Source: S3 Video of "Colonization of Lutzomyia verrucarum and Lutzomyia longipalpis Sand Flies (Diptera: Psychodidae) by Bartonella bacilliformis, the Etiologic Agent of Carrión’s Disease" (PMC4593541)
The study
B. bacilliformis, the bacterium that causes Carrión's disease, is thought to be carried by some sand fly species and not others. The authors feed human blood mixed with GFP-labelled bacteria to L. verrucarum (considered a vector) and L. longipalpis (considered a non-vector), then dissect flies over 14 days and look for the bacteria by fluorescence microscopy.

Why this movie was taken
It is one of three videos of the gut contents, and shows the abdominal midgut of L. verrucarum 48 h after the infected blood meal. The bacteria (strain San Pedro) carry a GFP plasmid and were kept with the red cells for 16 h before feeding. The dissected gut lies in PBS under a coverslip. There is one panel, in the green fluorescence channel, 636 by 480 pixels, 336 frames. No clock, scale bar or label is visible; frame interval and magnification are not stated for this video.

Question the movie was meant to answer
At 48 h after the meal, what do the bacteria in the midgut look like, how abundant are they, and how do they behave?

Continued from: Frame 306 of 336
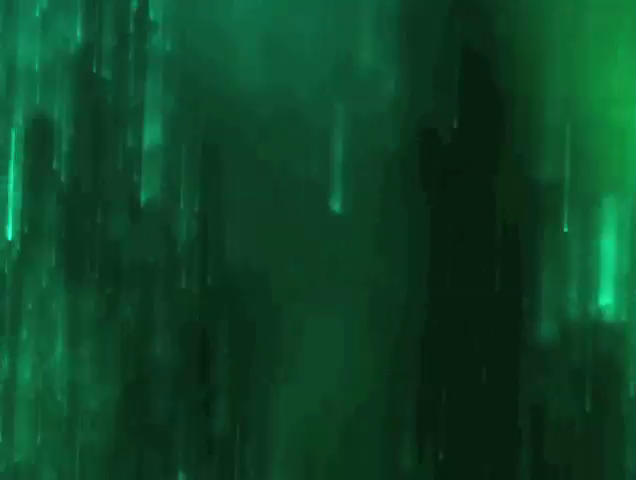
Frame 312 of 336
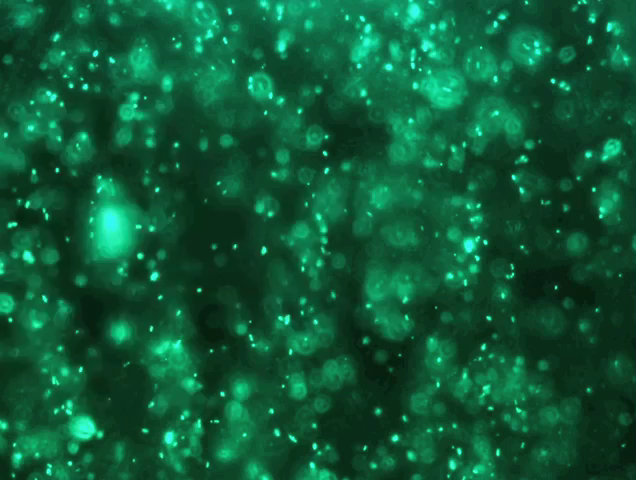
In the midgut contents, *B. bacilliformis* is dense right up to a fairly abrupt margin and then nearly absent. When the stage pauses, crowded rods and round bodies give way to a broad, smooth zone holding one bright aggregate and few other compact bodies, then a dark gap. This probably marks the edge of a piece of digested meal, with fluid or gut tissue beyond, though no wall is identifiable. The differently tinted glow across the gap stays smooth, so it is probably autofluorescent material, but compact bodies lie beside and over it, so bacteria may extend there too.

The stage then carries the view back into the dense side, and two bright aggregates keep their spacing during the move, again fitting passive transport. Where it stops, short rods, some in pairs or short chains, lie among many concentric-ringed bodies. Most rings are probably defocused bacteria at other depths; a few enclose sharp rods, which could be overlap or bacteria in or on altered blood cells. Pairs hint at division, but clumping would look alike, and one still view cannot test swimming.

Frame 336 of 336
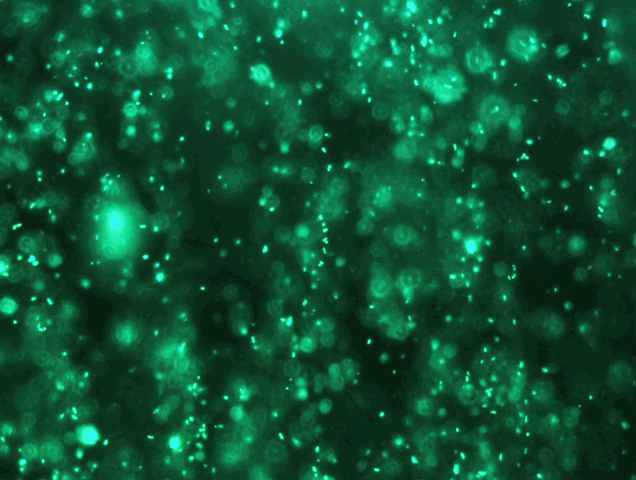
Most *B. bacilliformis* in this dense stretch stay in place now that the stage is still. The bead-like row near the centre and the bacteria around the large bright oval keep their arrangements, apart from slight shifts. Even the independent jitter expected of rods loose in fluid is missing. In the study's 24 h films of both fly species, by contrast, swimmers cross several body lengths along curved paths and many other rods jitter. Adhesion or entrapment in stiff contents therefore looks likely for most cells here.

A looser subset behaves differently. Above and beyond the oval, a ringed body and several rods or small groups creep steadily the same way, fastest in one zone and slower around it, past neighbours that barely move. Shared direction and a graded speed indicate slow flow or local shear carrying loosely held bacteria through a softer part of the meal.

A small focus change early on sharpens the row and shrinks the ringed body, supporting defocus as the source of many rings. No rod clearly divides or swims. At 48 h, the movie therefore shows abundant, patchy bacteria moving mainly passively; their viability remains untested.

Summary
The midgut of *L. verrucarum*, 48 h after feeding, is still digesting blood and holds abundant GFP-bearing *B. bacilliformis*. In sand flies generally, proteases break the meal down inside a peritrophic matrix, and microbes that stay enclosed can be lost with the residue (PMC5902042), so persistence requires surviving enzymes and avoiding loss. No matrix or gut wall could be identified here.

In the first region (frames 1–236), short rods and aggregates occupy overlapping depths, revealed as focus shifts. Most keep their places among neighbours, probably held by viscous meal, debris or one another. The contents themselves yield: from the first frames a soft mass at lower left creeps steadily past nearly still neighbours, its speed falling off toward the centre, and one quick, uneven slump at frames 135–137 goes the same way. Both carry bacteria passively.

The stage moves from about frame 237. Further contents hold dense clumps beside poor gaps (frames 248–302), and one dense area ends at a fairly abrupt margin (frame 307). In the final still view (to frame 336) most bacteria stay put, while a looser subset creeps one way. Frame interval is unknown, so real durations cannot be given.

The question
The movie answers mostly. Appearance is fairly clear: short rods, single, paired or in rows, and tight aggregates (frames 1, 61, 336); many rings are defocused bodies. Abundance is clear qualitatively: bacteria are numerous but patchy, at several depths and in every region paused on, with poor zones between (frames 14, 169, 253, 288, 307, 312). Still views here hold several hundred bright bodies in focus, against some tens in the study's 24 h *L. verrucarum* film, but these are single films with chosen fields, so growth is not shown. Autofluorescence may add to the haze.

Behaviour is clearer by comparison. In the 24 h films of both species, rods swim along curved paths and many others jitter. Here, in every still stretch, rods keep their spacing from near neighbours and move only with their surroundings (frames 57–60, 81–135, 137–165, 319–336); no clear swimming or division was seen. Focus changes and stage travel could still hide a rare swimmer. GFP does not prove viability, and one time point cannot show growth.

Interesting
1. *Bacteria gather in aggregates and rows.* Smooth bodies resolve into packed rods (frames 103, 135, 288), and a bead-like row persists at frame 336. These could be microcolonies, rods on debris or contents of burst red cells; *Bartonella* species carry adhesins of a family that mediates self-aggregation (PMC6434794). Clustering is certain, its cause is not. Confocal imaging with membrane and chitin stains, plus feeding two differently coloured strains, would separate clonal growth from clumping.

2. *Rods that swim at 24 h are still at 48 h.* Even Brownian jitter is missing, so death or flagellar shutdown alone is a poor explanation: free dead cells would still jitter. The rods are probably stuck to something or embedded in thickened, partly digested blood, with or without loss of motility. I am confident of the stillness, less so of its cause, and each time is one film. Timed imaging in intact and diluted contents, viability staining, flagellin expression and a non-flagellated mutant would test it.

3. *Bacteria-laden contents shear locally.* A soft mass slides past near-stationary neighbours throughout the first region (frames 1–231), and a second zone creeps at the end, so digestion may leave regions of different stiffness, affecting which bacteria are excreted. The shear is clear, but coverslip flow is a likely cause. Tracer beads in undissected guts, with peristalsis blocked or not, would test it.

